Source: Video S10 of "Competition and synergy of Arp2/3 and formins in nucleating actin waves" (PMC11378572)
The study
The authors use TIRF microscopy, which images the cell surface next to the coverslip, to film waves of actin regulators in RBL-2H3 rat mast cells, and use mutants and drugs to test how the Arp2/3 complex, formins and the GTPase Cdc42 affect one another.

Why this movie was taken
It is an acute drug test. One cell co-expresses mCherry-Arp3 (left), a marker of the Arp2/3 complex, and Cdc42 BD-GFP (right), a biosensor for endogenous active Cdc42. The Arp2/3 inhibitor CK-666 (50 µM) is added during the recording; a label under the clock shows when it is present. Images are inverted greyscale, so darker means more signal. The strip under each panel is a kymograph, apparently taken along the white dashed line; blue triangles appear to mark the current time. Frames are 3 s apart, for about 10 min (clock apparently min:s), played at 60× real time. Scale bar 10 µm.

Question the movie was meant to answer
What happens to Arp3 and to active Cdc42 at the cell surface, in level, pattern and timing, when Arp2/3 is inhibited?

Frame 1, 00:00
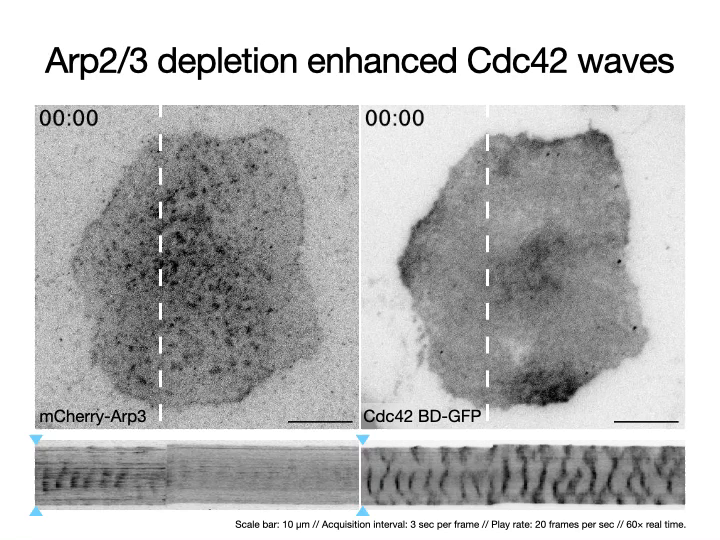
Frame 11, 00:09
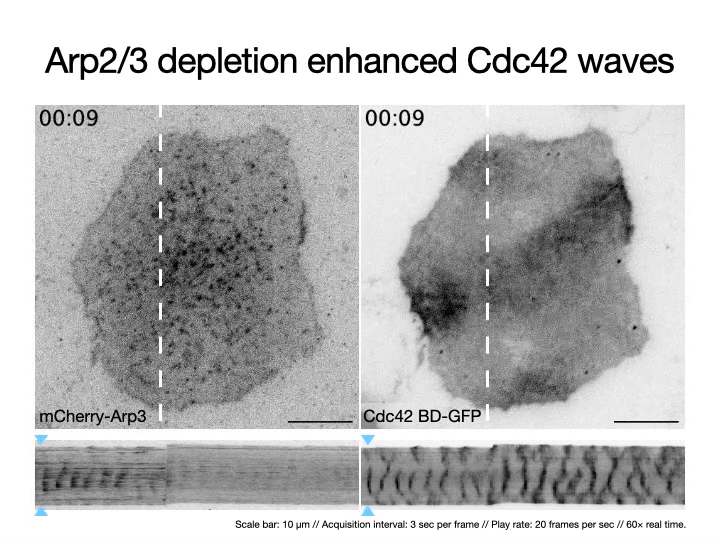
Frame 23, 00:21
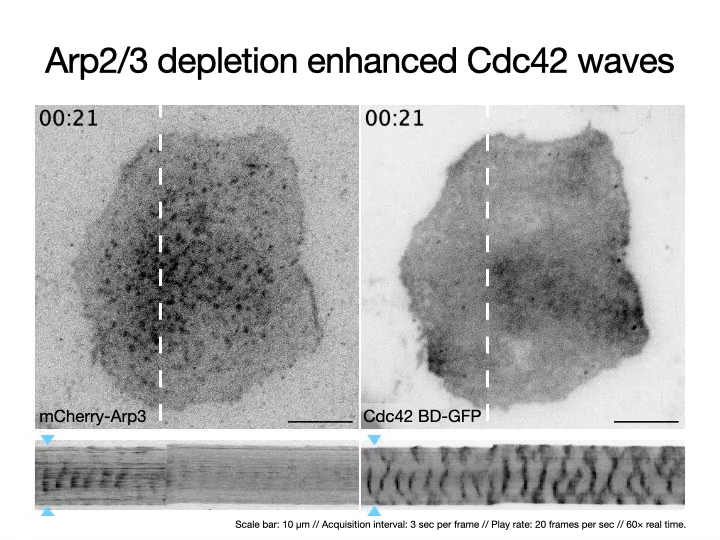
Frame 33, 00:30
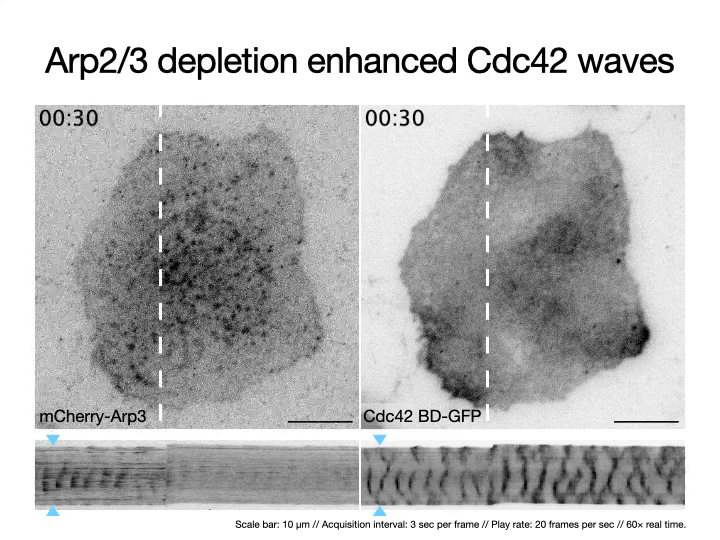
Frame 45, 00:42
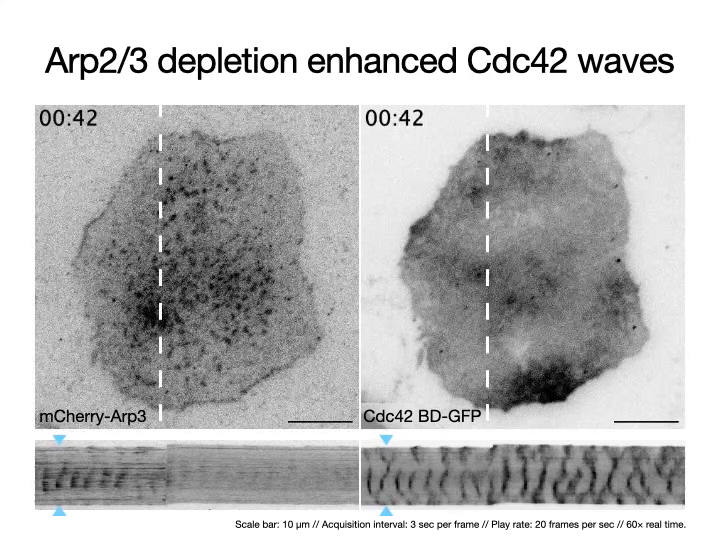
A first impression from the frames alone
Strong-weak alternation of Cdc42 pulses at the edge before the drug gives way to mostly one strong pulse per round. In the whole-movie kymograph, edge membrane before CK-666 shows strong bands near frames 20, 80, 145 and 190, with weaker bands between several of them (near 45, 105 and 210). So the one-minute edge rhythm may really be a half-minute rhythm with every second beat nearly failing. After the drug, strong bands recur about every 40 frames (40 s) with little alternation apart from a doublet near 330-355. This resembles 2:1 block or alternans in a medium that has not recovered when the next stimulus arrives. Branched actin could supply the slow recovery variable at edges, which would explain why the edges speed up while the interior slows. Band times are read by eye.

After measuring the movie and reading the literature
Alternating edge pulses not shown beyond chance
In the one drug-treated Cdc42 cell filmed here, one stretch of edge shows four tall and three small Cdc42 pulses before the Arp2/3 inhibitor, but they do not alternate more than shuffled pulses would, and two of the three small ones are tallest a few micrometres inside the cell, so a rhythm that half-fails on every second beat is not demonstrated.

The tests that would decide this are missing. Waves were not tracked one by one to the margin, no untreated or second CK-666 Cdc42 movie was measured, there is no washout, and no calls remain. The main result is from one cell with four slow cycles before the drug.

What is seen: at the concave margin, four tall pulses (18, 78, 144, 189 s) and three small ones (42, 105, 207 s) precede CK-666, close to the reader's times. One expected beat, between 144 and 189 s, gives no peak.

Alternation is not shown. Shuffling the notch's own heights gives at least as much odd-even contrast 37% of the time. Of 22 margin sectors, one passes p<0.05 and four alternate strictly. Just after the drug five of 24 do, and late none of 24. Thus strict alternation does not give way promptly to the drug. Edge lag-1 correlations agree. With five to seven peaks per sector, weak alternation could be missed; the mid zone leans slightly the reader's way, as does the one clean cytochalasin cell.

Two of the three small pulses are tallest 4-9 um inside and weak at the margin, whereas all four tall ones are tallest at the margin; the third cannot be separated from its neighbour's tail. The bottom margin is strong at 42, 108 and 171 s. I infer a mixture of edge waves and inland waves arriving weakly, at about 60%. The same depth profiles would fit partial failure at the margin, so I leave 20% for that. Branched actin as the slow recovery variable is untested.

A nearby lead is weaker than it first looks. The rim's dominant period changes from about 60 to 42 s, while the interior mixes about 30 and 57 s before the drug. But edge intervals counting every peak do not shorten (36, 36, 39 s), the interior's slowing depends on the measure, and the slow rim partly returns late. The one FMNL1 cell does not lose its noisy slow rim cleanly with dose. The two-armed rotation is present before and late in the drug.

In the paper I opened Figures 5 and 7, including 7B of this cell, and Supplement Figure S6, plus text passages. They show stronger Cdc42 and longer periods, and no account of alternation. Figures 3A, S3 and S4 remain unopened. The nearest outside paper I opened describes mixed-mode rhythms in related networks. The position jump at drug addition makes the fixed line unreliable for before/after comparison.

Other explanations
1) Every-second-wave (2:1) failure at the margin, about 20%. For: 60 vs about 30 s components in both channels; 2 of 3 weak beats attenuate toward the edge; edge biphase concentration 0.53 vs 0.16 inside (a pulse harmonic would give this too, no surrogate). Against: no separate peak for one expected beat; no alternation beyond shuffle at the notch or in the sectors; only four 60 s cycles.
2) Classical alternans with branched actin as the slow recovery variable, about 5%. Against: as above. Recovery was never measured and the drug is the only perturbation; the paper says Arp2/3 puncta are reduced at the peripheral edge, a mild argument against.
3) Chance plus choice of one line, about 15% as the whole account, and it also forms part of the best explanation. For: p = 0.37; strict alternation in 1-4 of 16-22 sectors pre and 4-5 of 23-24 just after drug.
4) Fixed line crossing the jump at drug addition: real, affects the before/after comparison of the line; it cannot create the pre-drug bands. The edge dominant-period change persists with separate masks.
5) Harmonic of a non-sinusoidal 60 s pulse: may explain edge 30 s power; does not explain the separate interior bands about 30 s apart in Figure 7B.

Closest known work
PMC11378572 (source, opened by passages and figures): nearest. Same cell, drug and signal, with enhanced Cdc42 and longer period; differs in not separating edge from interior and not discussing alternation.
PMC11186694 (review, opened by passages): nearest outside paper. Describes mixed-mode oscillations in phosphoinositide-Rho networks, citing Tong, Xu and Wu 2023 (not found in searches, not opened). Same: complex rhythms in a cortical GTPase network. Differs: Rho/contractility pulses, E-Syt1 control, no CK-666 or edge/interior comparison.
PMC7929972 (opened by passages): GTPase-actin feedback models producing spiral waves and waves meeting the cell edge. Differs: theory.
PMC13281794 (opened by passages): mitotic Cdc42 waves in mast cells; the passages returned were only references. PMC3557052 (travelling to standing actin waves): not in the open collection. PMC8479871: abstract only.
Left as new: no established effect; only a one-cell lead that the rim's dominant period falls from about 60 to 42 s under CK-666.

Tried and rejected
Height alternation by lag-1, odd-even contrast and turning points: not beyond shuffle at the edge, low power. Two-armed rotation lost under drug: winding -2 pre, -1 first post window, -2 late, so it does not track the drug; no null test. Clean dose-dependent loss of a slow rim in the FMNL1 cell: edge 53 vs 27-29 s pre; 66-74 vs 31-33 s at 50 uM; 47 vs 37 s early 150 uM; 60 vs 45 s late: rejected. Cytochalasin comparison as an edge/interior control: only cell 6 is clean (119 s in all zones, about five cycles), and a chronic actin poison is not CK-666; withdrawn as support. My earlier statement that strong beats start at the margin is withdrawn: I measured height by depth, not direction. My earlier statement that the interior slows while the edge speeds up is withdrawn as unqualified. Tests needed and not run: wave-by-wave tracking to the margin, untreated Cdc42 cells, washout, more drug-treated cells.

